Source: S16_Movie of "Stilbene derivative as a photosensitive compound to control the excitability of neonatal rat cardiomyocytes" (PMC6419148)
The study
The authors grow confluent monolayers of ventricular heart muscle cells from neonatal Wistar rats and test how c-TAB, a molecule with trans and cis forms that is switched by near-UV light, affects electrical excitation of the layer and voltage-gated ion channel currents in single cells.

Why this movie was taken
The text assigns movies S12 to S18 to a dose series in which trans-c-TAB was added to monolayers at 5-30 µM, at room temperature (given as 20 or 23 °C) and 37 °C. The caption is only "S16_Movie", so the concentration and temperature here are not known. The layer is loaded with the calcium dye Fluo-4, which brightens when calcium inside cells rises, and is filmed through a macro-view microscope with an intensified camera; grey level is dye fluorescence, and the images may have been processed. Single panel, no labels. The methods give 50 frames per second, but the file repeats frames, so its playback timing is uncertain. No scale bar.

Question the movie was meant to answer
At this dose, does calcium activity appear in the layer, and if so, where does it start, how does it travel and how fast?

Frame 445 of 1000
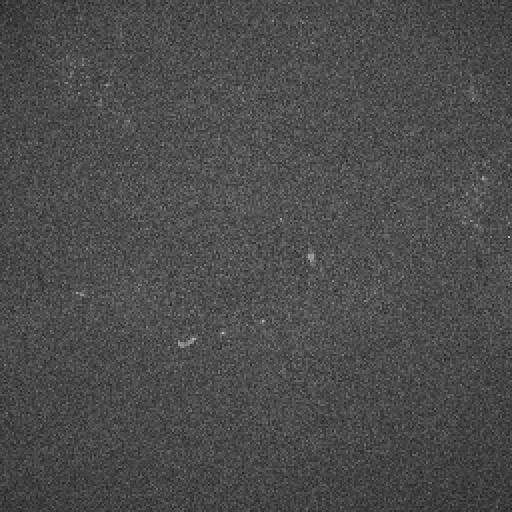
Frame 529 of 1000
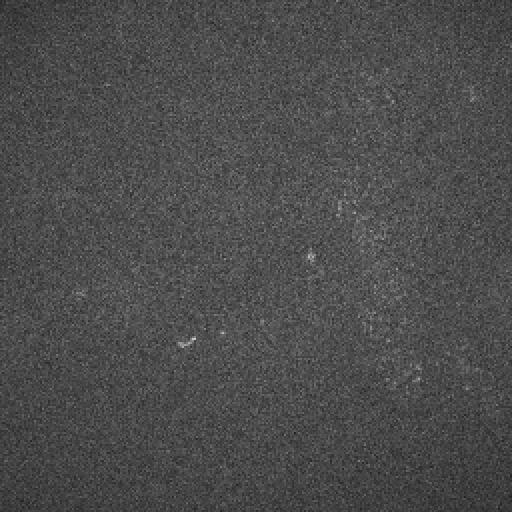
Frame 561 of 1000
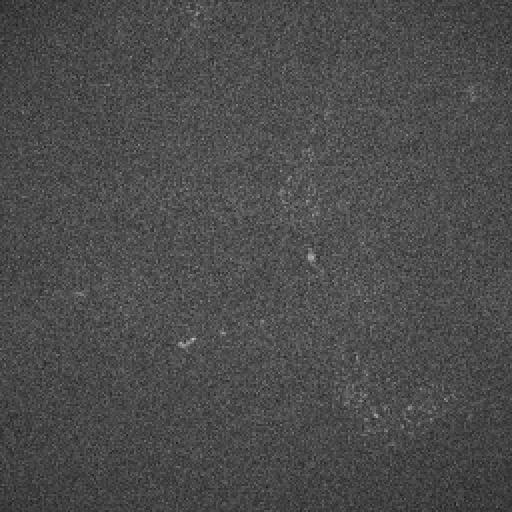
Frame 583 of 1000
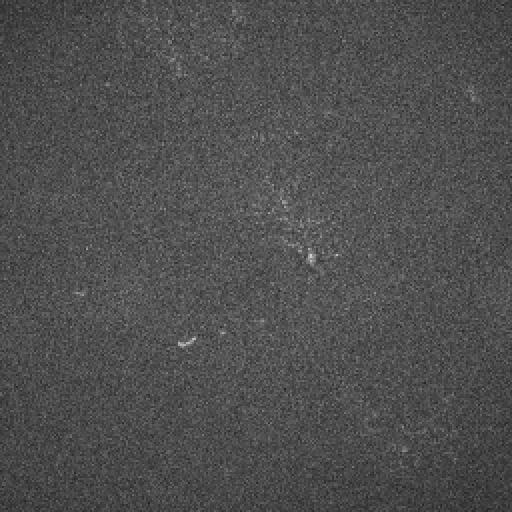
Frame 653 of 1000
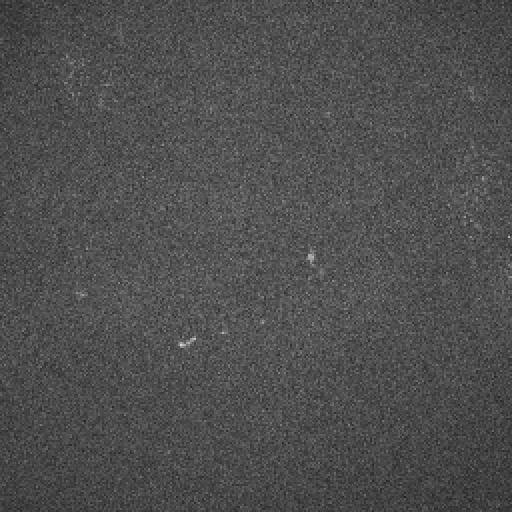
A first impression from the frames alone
The upper route seems to slow by about ten frames one beat before it fails. Seen: matching stages of waves 3 and 4 are not separated equally everywhere. The lower right hook looks alike at 571 and 770 and again at 583 and 779, about 196-200 frames apart. The upper and central front looks alike at 514 and 721, at 583 and 799, and at 599 and 811, about 207-216 frames apart. The right margin itself started about 204 frames apart. The upper route thus lost time relative to the lower one in wave 4, and in wave 5 the upper limb failed. Established: slowing before a dropped beat is typical of Wenckebach-type block, and conduction slows after a short rest; wave 3 followed a missed beat, so its cells had rested about 400 frames. Inference: incomplete recovery built up over successive beats, which sudden block would not show. Stage matching by eye is good to perhaps 5 frames, and the lower-edge front, present only in wave 4, may have helped the hook.

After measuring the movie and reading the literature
Upper wave path slows before its next failure
In one drugged sheet of rat heart cells, the second wave after a skipped beat crossed one weak strip about 4% of a cycle later than the first while a neighbouring path kept time, and the next wave then died at the edge of that strip; whether the slowing caused the failure was not tested.

Stated first: these files cannot test the cause. They hold calcium images without voltage or controlled pacing, and too few beats for a delay-against-rest curve.

At 20 µM trans-c-TAB and 37 °C, waves enter this cell sheet from the right margin about every 205 frames. A lower path to the hook carries 5 of 5 waves. An upper path to the cells above the central bright spot carries 3 of 5 directly: wave 2 dies, and wave 5 dies on the direct path although a detour from the top edge re-excites the region about 50 frames late.

The timing observation holds. From wave 3 to wave 4 the margin interval is 203.4 frames and the lower route 203.5, but the upper route takes 211.3; all 26 upper blocks exceed every margin block. Upstroke times and filtered images agree, and an imposed shift was recovered. This is one wave pair, however many blocks sample it. The reader's early hook is confined to the inner hook, which the additional bottom front of wave 4 reached.

Along the upper path the lag is near zero at x=464, 2-3 frames at 440-416 and 10 at 320. Waves 2 and 5 are present at 440 and gone at 416. Slowing thus begins where the failed waves break, but accrues mostly beyond it.

Rest fits. Wave 3 followed about 400 frames of local rest and wave 4 about 212. In S15, the same dish at 15 µM, the more rested of two beats gained 3-4 frames on the upper path. That is 2 of 2 pairs with both rests visible.

The claim that lost recovery builds up until a beat drops is weaker. In S16, 3 of 3 conducted upper beats fit it. In S15 a rested, earlier beat was followed at once by a drop, so 3 of 4 usable beats fit. Wave 4 was not late relative to wave 1 at the break edge, and beyond it by only about 2 frames after allowing for lower-route drift. Wave 2 arrived 6-8 frames early, while wave 5 failed without being early. Chance failure of a marginal strip remains open. Sodium-channel recovery is a guess from the paper's single-cell data.

The paper plots one speed per dose and, in the passages read, nothing on dropped beats. The nearest opened work maps growing delay before block in rabbit AV node. What remains new is only the setting: a modest, clean example of familiar behaviour in one dish.

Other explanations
1. Eye-matching error or noise: excluded for waves 3 to 4; 26 of 26 blocks, three methods. <2%.
2. Slow drift of the whole field: real (lower route +3 frames against margin from wave 1 to 4), but it cannot explain upper-only change from 3 to 4 or the upper route being quicker in wave 3 than in wave 1. 5%.
3. Early arrival causes the drop: margin interval into wave 2 was 196-198 against 203-207 otherwise, and in S15 the margin intervals into the dropped waves at 423 and 865 were 226 and 188 peak to peak, the second being short; wave 5 of S16 came at 204-206 and still failed. 35% as a contributor, 10% as the whole cause.
4. Different route or front shape: wave 3 bulges ahead near the centre and wave 4 has an additional bottom front, which explains the early inner hook; the upper lag rises smoothly along one path. 10-15%.
5. Larger or slower calcium transient after rest: upstroke lags at three levels agree. 5%.
6. Chance failure of a marginal strip, slowing coincident: two drops in S16; not excluded. 30%.

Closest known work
Nearest opened: PMC10154624, optical mapping of rabbit AV node in which the atrium-to-node delay grows over beats 1-3 and beat 4 fails. Same: delay before a dropped beat, mapped in space. Different: nodal tissue, voltage dye, imposed pacing, large growing delays. 
PMC4935945 (opened): simulated 2:1 'Wenckebach' block at a heterogeneity in ventricular tissue; no experiment. 
PMC4807758 (opened): the sister compound azoTAB slows propagation in the same kind of cells; no dropped beats in the passages read. 
PMC5644204 (opened): no match for Wenckebach, conduction block or 2:1. 
PMC3106008 (abstract only): halved excitability alters velocity restitution in mouse heart. 
Left as new: only the setting, a drug-depressed monolayer with a slowing path beside a steady one. Searches (21-23, 30-34) match titles and abstracts of open papers only, so a printed precedent may exist.

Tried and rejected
Half-maximum times in blocks: same map, noisier. Dating wave 0 from its decay tail: two methods disagree, not used. Wave 4-to-5 upper lags in a check: hit the lag limit because wave 5 arrives by a detour. S17 as a repeat: one of its four full margin waves gave a direct upper response (U1 253, U3 291, C1 weak at 367), so no pair. S15 wave at margin 423 as a simple drop: another front had crossed the centre at about 411. S15 region U2: no usable match (correlation -0.10). A check failed with a script error; a check is the corrected run. Absolute speed not calculated: no scale bar, uncertain frame time.

